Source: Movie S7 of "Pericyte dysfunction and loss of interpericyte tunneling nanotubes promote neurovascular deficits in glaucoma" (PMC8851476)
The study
The authors raise eye pressure in mice by injecting magnetic microbeads into the anterior chamber, image retinal capillaries and pericytes, and study interpericyte tunneling nanotubes (IP-TNTs), fine processes that link pericytes on separate capillaries.

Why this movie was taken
It is part of the calcium recordings from IP-TNT-linked pericytes. The retina is from an NG2-GCaMP6f mouse, in which pericytes express the calcium sensor GCaMP6f (green, brighter when calcium rises). Lectin (red) shows the structures. The legend places a proximal pericyte on the left, a distal pericyte on the right and the IP-TNT between them. The movie opens on the lectin view and later shows the green channel with a clock in seconds. White arrowheads are the authors' marks. The legend also mentions calcium traces below and a part B with further analysis; neither is visible in the two frames checked. 5 frames per second; scale bar 5 µm. The legend does not say whether the eye was treated, or whether this is live retina or an explant.

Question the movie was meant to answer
Does calcium change in the two pericytes and the IP-TNT, and if so where and when?

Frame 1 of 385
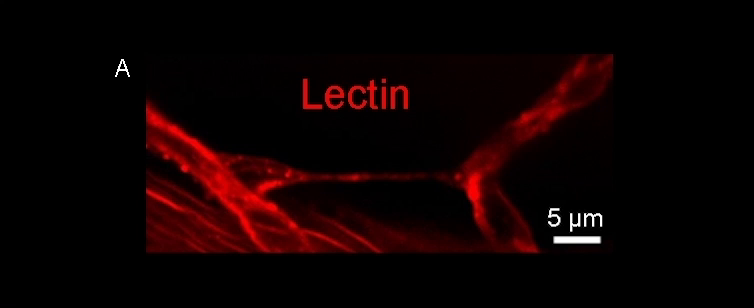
Two retinal capillaries run separately here, joined by an interpericyte tunneling nanotube about 17 µm long by the scale bar. Lectin binds sugars on endothelium and the vascular basement membrane, so it outlines the capillary walls and the bridge. The bridge leaves the proximal capillary from a broad, two-edged base, probably where the proximal pericyte's soma or a large process bulges off the wall, then narrows to a thin strand that meets the distal capillary at a bend or branch. The fine parallel strands beside the proximal capillary may be nerve fibre layer, though lectin alone cannot identify them.

Pericytes wrap capillaries and help set their diameter. In earlier work, rising pericyte calcium engaged actomyosin and narrowed the vessel, falling calcium let it relax, and IP-TNTs carried calcium signals between pericytes, helping coordinate flow between neighbouring capillaries. GCaMP6f in these pericytes will test whether calcium changes at either end or along the tube, and in what order.

For now the frame shows only anatomy: the bridge looks continuous from one capillary to the other, without an obvious break. Lectin does not report calcium, pericyte tone or an open cytoplasmic channel, so neither the resting calcium level nor working coupling can be judged yet.

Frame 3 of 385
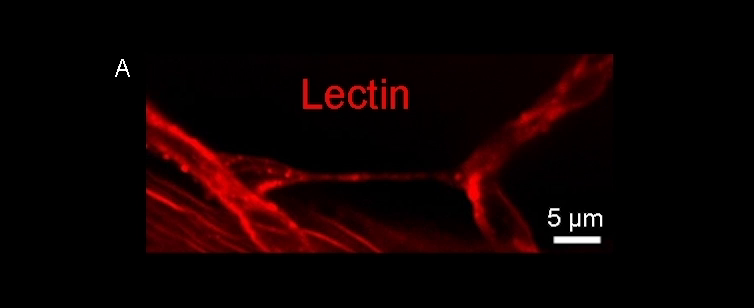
The capillaries, the nanotube and its broad proximal base did not visibly change, so there is no sign here of vessel narrowing, pericyte movement or remodelling of the bridge. These frames probably repeat one still lectin image held as an anatomical reference, in which case the lack of change says nothing about how stable the living tissue is.

The bridge is thinnest, or least labelled, about 3 µm short of the bright spot at the distal capillary, where lectin falls to roughly a third of its usual level along the tube. It still stands clearly above the dark tissue around it, so the tube probably narrows, carries less lectin-binding sugar or leaves the focal plane there rather than ending. A break shorter than the optical blur could still hide in that stretch. GCaMP6f has not yet been shown, so calcium in both pericytes and the tube remains unknown.

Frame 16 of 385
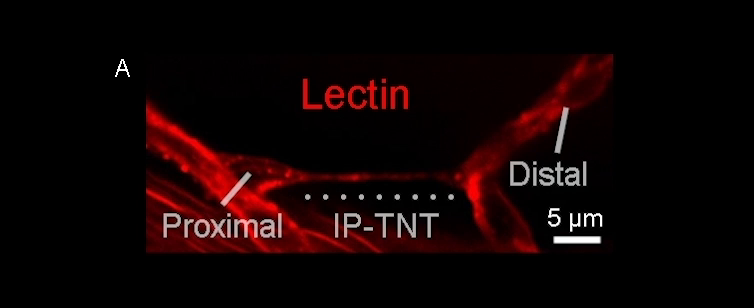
The capillaries and nanotube show no visible change, which fits a held still image, so there is still no evidence about calcium or vessel tone. The authors' labels do clarify the cell layout. The proximal pointer ends in the broad base of the tube, supporting the earlier guess that the proximal pericyte's soma bulges there and gives rise to the tube.

The distal pointer meets the other capillary roughly 13 µm from where the tube lands. If it marks the distal soma, the tube probably contacts a process of that pericyte running along the vessel, though lectin does not show the process itself. This matches earlier work, in which the tube opened from the proximal soma but ended closed on a distal pericyte process, coupled through gap junctions. A calcium signal would then have to pass the tube, that junction and the process to travel between somata, so GCaMP6f timing should be compared at each site.

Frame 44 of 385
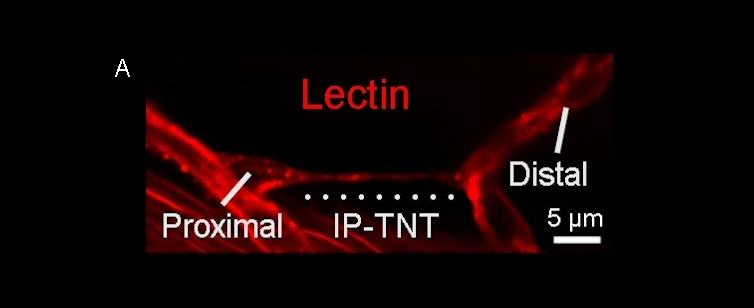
The pericytes, capillaries and nanotube did not visibly change: lectin labelling keeps the same pattern on both vessel walls and along the tube, even down to individual bright spots. Such exact repetition supports the earlier reading that this is one held reference image, so it cannot show that the vessels were relaxed or the pericytes quiet.

The anatomy leaves two candidates for the distal cell body beside the authors' pointer. Just beyond its tip, a faint, rounded outline about 5 µm across bulges from the distal capillary, which could be a soma wrapped in basement membrane or simply a curving stretch of capillary. Just short of the tip, on the side facing the tube, the capillary carries a brighter, elongated, double-edged swelling with a darker centre, which would also suit a pericyte soma. If the soma is this swelling, its near end lies only about 6 µm from where the tube lands. Lectin cannot choose between them; GCaMP6f inside one or the other should. Calcium in either pericyte has still not been shown.

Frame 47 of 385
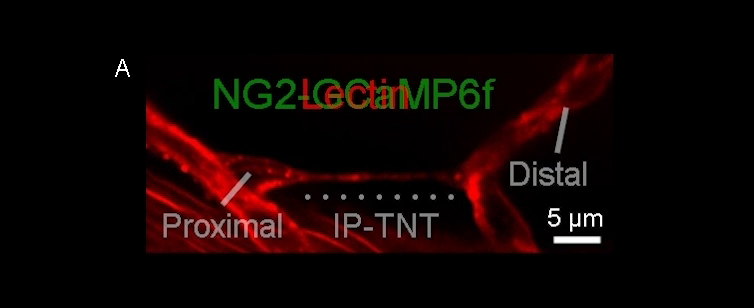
The pericytes, capillaries and nanotube did not visibly change. Lectin keeps the same pattern while only the captions cross-fade, so this is still the held reference image and shows no GCaMP6f signal from either cell.

The proximal base does show more of its cell structure: a lectin-poor interior a few micrometres across, enclosed by labelled edges that converge into the tube, with a few bright spots near the taper. This fits a pericyte soma, with lectin marking its surface or basement membrane and the dark interior probably holding nucleus and cytoplasm. The spots could be glycan-rich vesicles or folds of the surface; lectin cannot separate these.

GCaMP6f, made inside the pericyte, should report from that interior rather than the vessel wall. Because resting brightness also depends on sensor amount and cell thickness, a dim tube need not mean low calcium; changes over time at each site will be more informative.

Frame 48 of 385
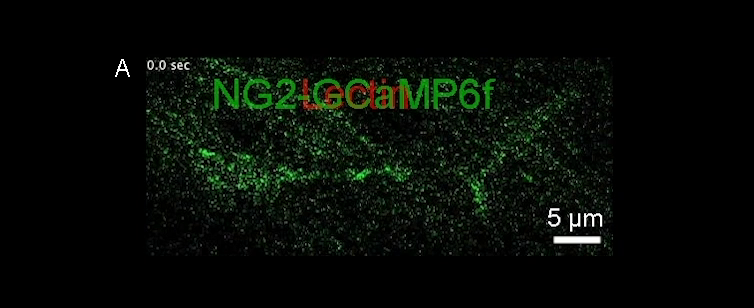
The pericytes now report calcium for the first time: this is GCaMP6f at clock zero, so the switch from lectin is a change of channel, not a calcium rise. The proximal pericyte gives a grainy signal across the tube's broad base and the adjoining capillary wall, broadly supporting a pericyte cell body there. Sensor signal continues into the nanotube, so the bridge contains pericyte cytoplasm and is not just a lectin-coated strand.

Along the tube, the sensor is brightest in patches near the middle, then fades into noise over roughly the last 6 µm. The patches could be local calcium microdomains, perhaps near mitochondria or ER, or simply thicker stretches holding more sensor. The faint end may be thinner, out of focus or low in calcium.

On the distal capillary, signal is clearest just beyond the landing point, with only a faint trace toward the marked distal cell, whose soma does not stand out. One noisy frame sets no order of events.

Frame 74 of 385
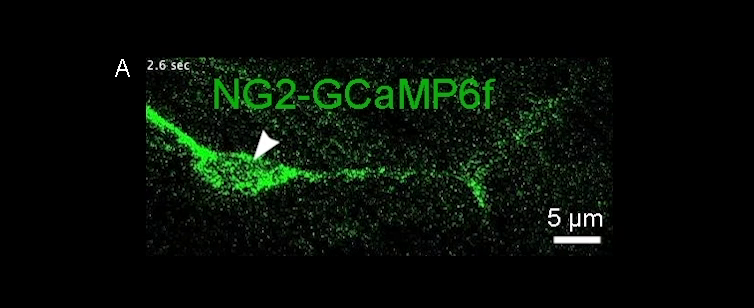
The proximal pericyte has started a strong calcium rise, which moves from its process along the capillary into the cell body. GCaMP6f only flickers until about 1.4 s. The far end of the process brightens at 1.6 s and the rise travels toward the soma at roughly 15 µm/s, yet at 2.2 s the soma is still dim. By 2.4 s the whole soma and the tapered root of the nanotube have lit up together. A thin process feeding a much larger soma could stall a wave like this until release catches on, or depolarisation could open entry channels over the whole soma at once. In brain mid-capillary pericytes, calcium signals draw on both ER release channels and Orai entry (PMC10164186). The trigger lies in the process or beyond the field. The rim outshines the middle, probably because the sensor is largely excluded from the nucleus.

The tube has only begun to exceed its flicker by 2.6 s. Its mid-tube patch stays brighter than the neighbouring tube on average throughout the quiet period, which suits a thicker section. The distal process at the contact brightens by about a third between 1.2 and 1.6 s, before the proximal soma responds. Because the proximal soma dims slightly over the same time, a small focus shift could explain this, and it is no evidence of transfer.

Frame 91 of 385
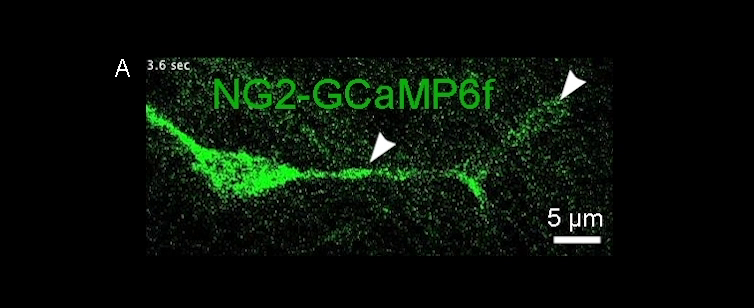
Calcium now spreads through the proximal soma and along the nanotube. GCaMP6f fills in the soma's dimmer middle from 2.6 s until about 3.0 to 3.2 s and then levels off. In the tube, the rise moves outward: it is half complete beside the root by about 2.5 s, through the first few micrometres by 2.7 s and roughly 10 µm along by 3.0 s, a pace of about 20 µm/s. Such a steady pace is more than buffered calcium would be expected to keep over that distance, so local release or entry in the tube probably helps. The bright segment about 5 to 8 µm along rises by nearly the same factor, about 2.7-fold, as the dimmer stretch before it. That favours a thicker, sensor-rich section over a special release site.

The last few micrometres of tube stay faint. The distal process at the landing point brightens again by about a third at 3.2 s, roughly when a signal at that pace would arrive. The marked distal soma shows a faint outline slightly above its earlier level, but both distal sites were already creeping up before the proximal wave, so transfer is only suggested. The clock is held at 3.6 s, so the steady signal there is no calcium plateau.

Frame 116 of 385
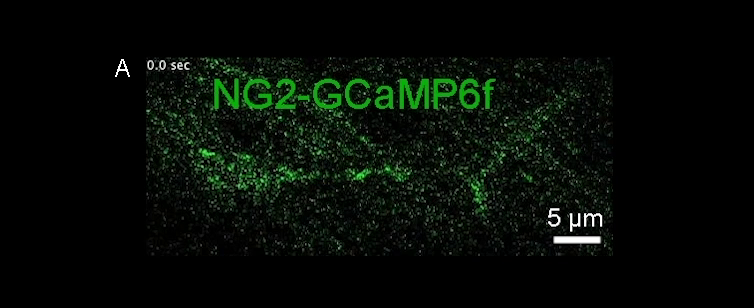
The pericytes have not recovered from their calcium rise here: the clock has gone back to 0.0 s, and the dim, patchy pattern matches the first GCaMP6f frame, so this is a replay of the same recording. The rise has not been seen to end, and nothing can be said about how fast pumps clear the calcium.

Setting this baseline against 3.6 s does show where calcium changed. The proximal process brightens almost five-fold, from nearly invisible, and the soma and tube root two- to three-fold, so most of the increase is in the proximal cell. The mid-tube patches are already present at rest in roughly the same places, which favours thicker, sensor-rich stretches that then brightened, over newly opened release sites.

The distal process at the landing point changes from broken spots to a continuous strand reaching the tube end, and the distal soma gains a faint outline. Both end clearly brighter than they began, but two moments compared cannot show when they rose, and a small focus shift could add to the difference, so transfer remains unproven.

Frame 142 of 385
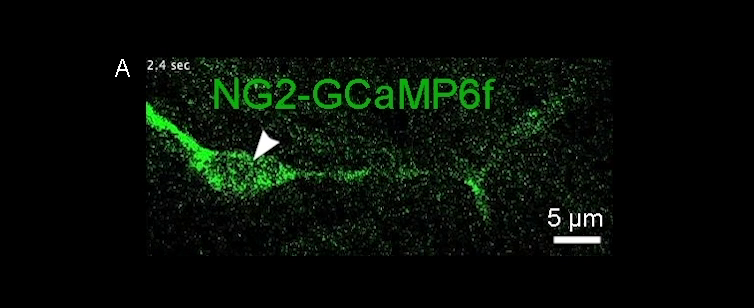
The proximal pericyte's calcium wave is shown again, entering along its capillary process and then filling the soma. As a replay of the same recording, this adds timing detail rather than a second event. GCaMP6f in the process only flickers through 1.4 s. Its far end brightens at 1.6 s, and by 1.8 s the process is intensely bright there and fades to a grainy edge toward the still-dim soma. That gradient favours an origin beyond the visible stretch, either further along this cell or in a coupled neighbour. The front reaches the process-soma junction by about 2.0 to 2.2 s, and only at 2.4 s do the soma and nanotube root brighten, together and within one 0.2 s step. The soma therefore responds about 0.8 s after the process first brightens, as if the wave hesitates at its entrance before being regenerated by store release or entry.

The tube's proximal half is now clearer, but not beyond its earlier flicker. The distal process is already a continuous, brighter strand by 1.2 to 1.6 s and the distal soma has drifted slightly upward over the same time. Both changes precede the rise in the proximal soma, so they are no sign of calcium delivered through the tube.

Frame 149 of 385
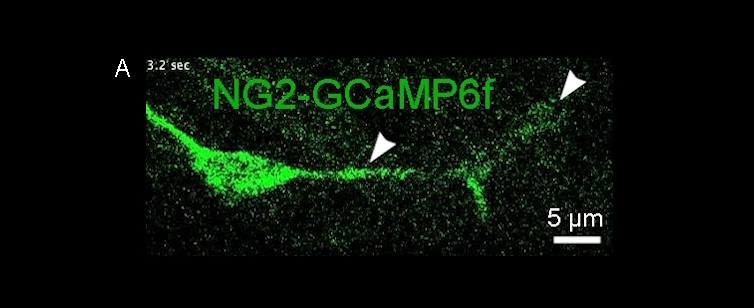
Calcium in the proximal pericyte now extends from the soma into the nanotube, while the process where the wave arrived is already past its peak at its far end. GCaMP6f is strong at the tube root by 2.6 s and increases across the soma's middle through about 3.0 s. The tube's proximal half forms a brighter, more continuous strand by 3.0 s, and signal reaches past mid-tube at 3.2 s, well beyond its earlier flicker. The rise moves outward along the tube at about 20 µm/s, a little behind the soma. Meanwhile the far end of the capillary process dims by about a fifth while the stretch beside the soma does not, perhaps because pumps are clearing calcium there first, though a focus shift could do the same.

The authors' pointers move from soma to tube to distal soma, marking the last at 3.0 s, but its sensor signal barely exceeds that at 2.4 s. At the tube's pace, a signal would need until about 3.4 s to reach the distal contact and longer to reach that soma. A response there at 3.0 s would therefore need something faster, such as electrical coupling through gap junctions, or an independent cause.

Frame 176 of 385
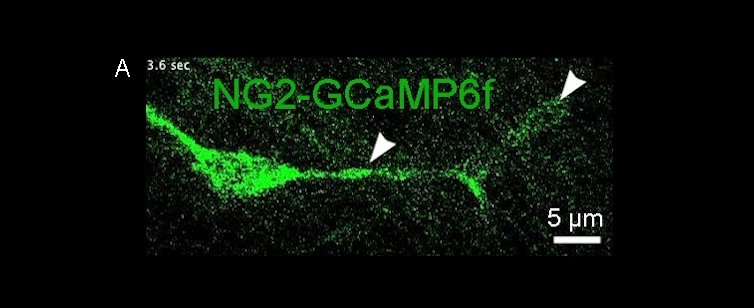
Calcium stays high in the proximal pericyte, and the nanotube now reports its most complete signal between the two cells. From 3.2 to 3.6 s, GCaMP6f remains intense in the process, soma and tube root, the tube beyond its midpoint reaches its plateau, and the faint last few micrometres join into a thin strand reaching the distal process. That process has stepped up by about a third since 3.0 s and is brightest around the landing point. The step comes roughly when a signal moving along the tube at 20 µm/s would arrive, so calcium entry or release at the contact, probably through gap junctions, is possible.

The distal soma is clearer in shape: its grainy, elongated outline now stands above the flicker of the first second, though most of that gain built up slowly, beginning before the proximal soma responded. The stretch between it and the landing point rises little above its own baseline, so no continuous signal links the two. Faint strands elsewhere also appear at 3.6 s, so a slight focus change could contribute to this outline and to the newly continuous tube. Transfer to the distal soma is still unproven. The clock then holds at 3.6 s, so neither a plateau in time nor recovery beyond it is shown.

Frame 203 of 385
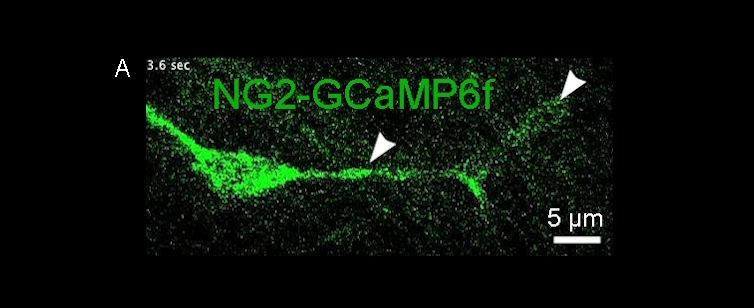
The pericytes and nanotube show no new calcium change: the clock stays at 3.6 s and GCaMP6f repeats down to the individual specks of noise, which live cells could not do. This is one held image, so it says nothing about whether the proximal pericyte sustains its calcium or clears it with pumps, or whether the distal soma responds later.

The held state is still uneven between the cells, with strong signal in the proximal process, soma and tube root, weaker signal along the tube, and only a faint outline of the distal soma. That outline fills the elongated swelling of the capillary just short of the marker, and leaves the rounded lectin outline beyond it without sensor. The swelling is therefore the better candidate for the distal soma, and the rounded outline is more likely a bend of the capillary. The distal process fading away from the landing point is poor evidence for calcium entry there, because that process was already visible before the proximal wave and may simply be thicker or better focused near the contact.

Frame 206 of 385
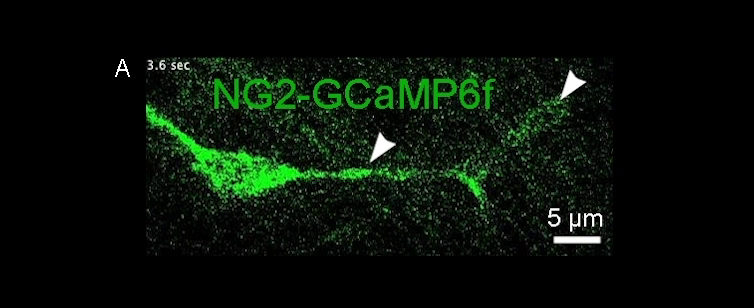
The pericytes and nanotube show no new calcium change: the same GCaMP6f image is still held at 3.6 s, so it adds nothing on whether the proximal pericyte recovers or the distal soma responds later.

The held image does give a clearer view of the tube's brightest stretch, a spindle about 3 to 3.5 µm long flanked by dimmer, thinner-looking segments. That shape suits a local swelling of the tube, which would hold more sensor and look brighter at the same calcium level. Its change from baseline agrees: it rose by about 2.7-fold, no more than the thinner stretch between it and the root, so calcium probably rose about equally in both and a special release site is not needed. In earlier work IP-TNTs carried mitochondria (PMC12321763), and one lodged here could widen the tube and buffer calcium, but nothing in this movie labels organelles.

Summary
Pericytes wrap capillaries and help set their diameter. In earlier work, rising pericyte calcium favoured contraction, and IP-TNTs passed calcium signals between pericytes on separate capillaries. Lectin first shows two capillaries joined by a bridge about 17 µm long, rooted at the proximal soma (frames 1–47). GCaMP6f then shows pericyte cytoplasm inside the bridge.

For about 1.4 s the proximal pericyte only flickers. Calcium rises at the far end of its capillary process from 1.6 s and travels toward the soma at about 15 µm/s. The front reaches the process-soma junction by 2.0–2.2 s, and the soma and tube root then light up together at 2.4 s. This order suggests a regenerative wave, probably using store release, calcium entry or both. From about 2.6 to 3.2 s the rise moves along the tube at about 20 µm/s, and by 3.6 s a thin signal spans it. The distal process and soma brighten less, and more gradually.

The sequence is replayed, then held at 3.6 s, so recovery is never seen; in the paper's Movie S5 another proximal pericyte returned to baseline in about 6 s. From frame 217 part B shows colour-coded stills of the same 0–3.6 s, adding no new event. Capillary diameter was not shown during the rise.

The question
Partly answered. Calcium clearly rises in the proximal pericyte, process before soma (frames 74, 91 and 142). It also rises in the nanotube, after the soma and from its root outward (frames 91, 149 and 176), by about 2.4- to 2.7-fold through the first two thirds. The last few micrometres stay near noise.

The distal cell ends brighter than it began, with its process and soma signal each about doubled above background, but the cause is open. The process and soma began to brighten at about 1.2–1.6 s, before the proximal soma responded, and slight focus drift could contribute. A second step in the distal process at 3.2 s comes when a signal moving along the tube might arrive. The order is therefore only partly proximal to distal, and transfer is not proved. There is one event, no blocked or cut tube, and the traces named in the legend do not appear in the file.

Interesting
1. The wave enters the proximal soma from its capillary process, so the event may start in a neighbouring pericyte and be relayed by this one. It also seems to hesitate for about 0.4 s at the soma's entrance, then fills the soma within one 0.2 s step. The direction is fairly certain, the source and the reason for the pause unknown. Wider, faster imaging, with gap junction blockers or store depletion, would test this.

2. The brightest distal process runs from the landing point along the capillary branch leading away from the marked distal soma. The tube may contact a pericyte straddling the branch point, or a third cell. Its early brightening could be that cell's own activity or a focus shift. The position is clear but its owner is not. Single-cell dye filling or sparse labelling with three-dimensional reconstruction, plus a calcium-insensitive marker, could settle both.

3. A spindle about 3 to 3.5 µm long interrupts the otherwise thin tube. It rose by the same factor as the thinner stretch before it, so a swelling holding more sensor is likelier than a site of local release. A mitochondrion inside it is a guess. A mitochondrial label, plus a calcium-insensitive cytosolic marker to correct for thickness, would test this.

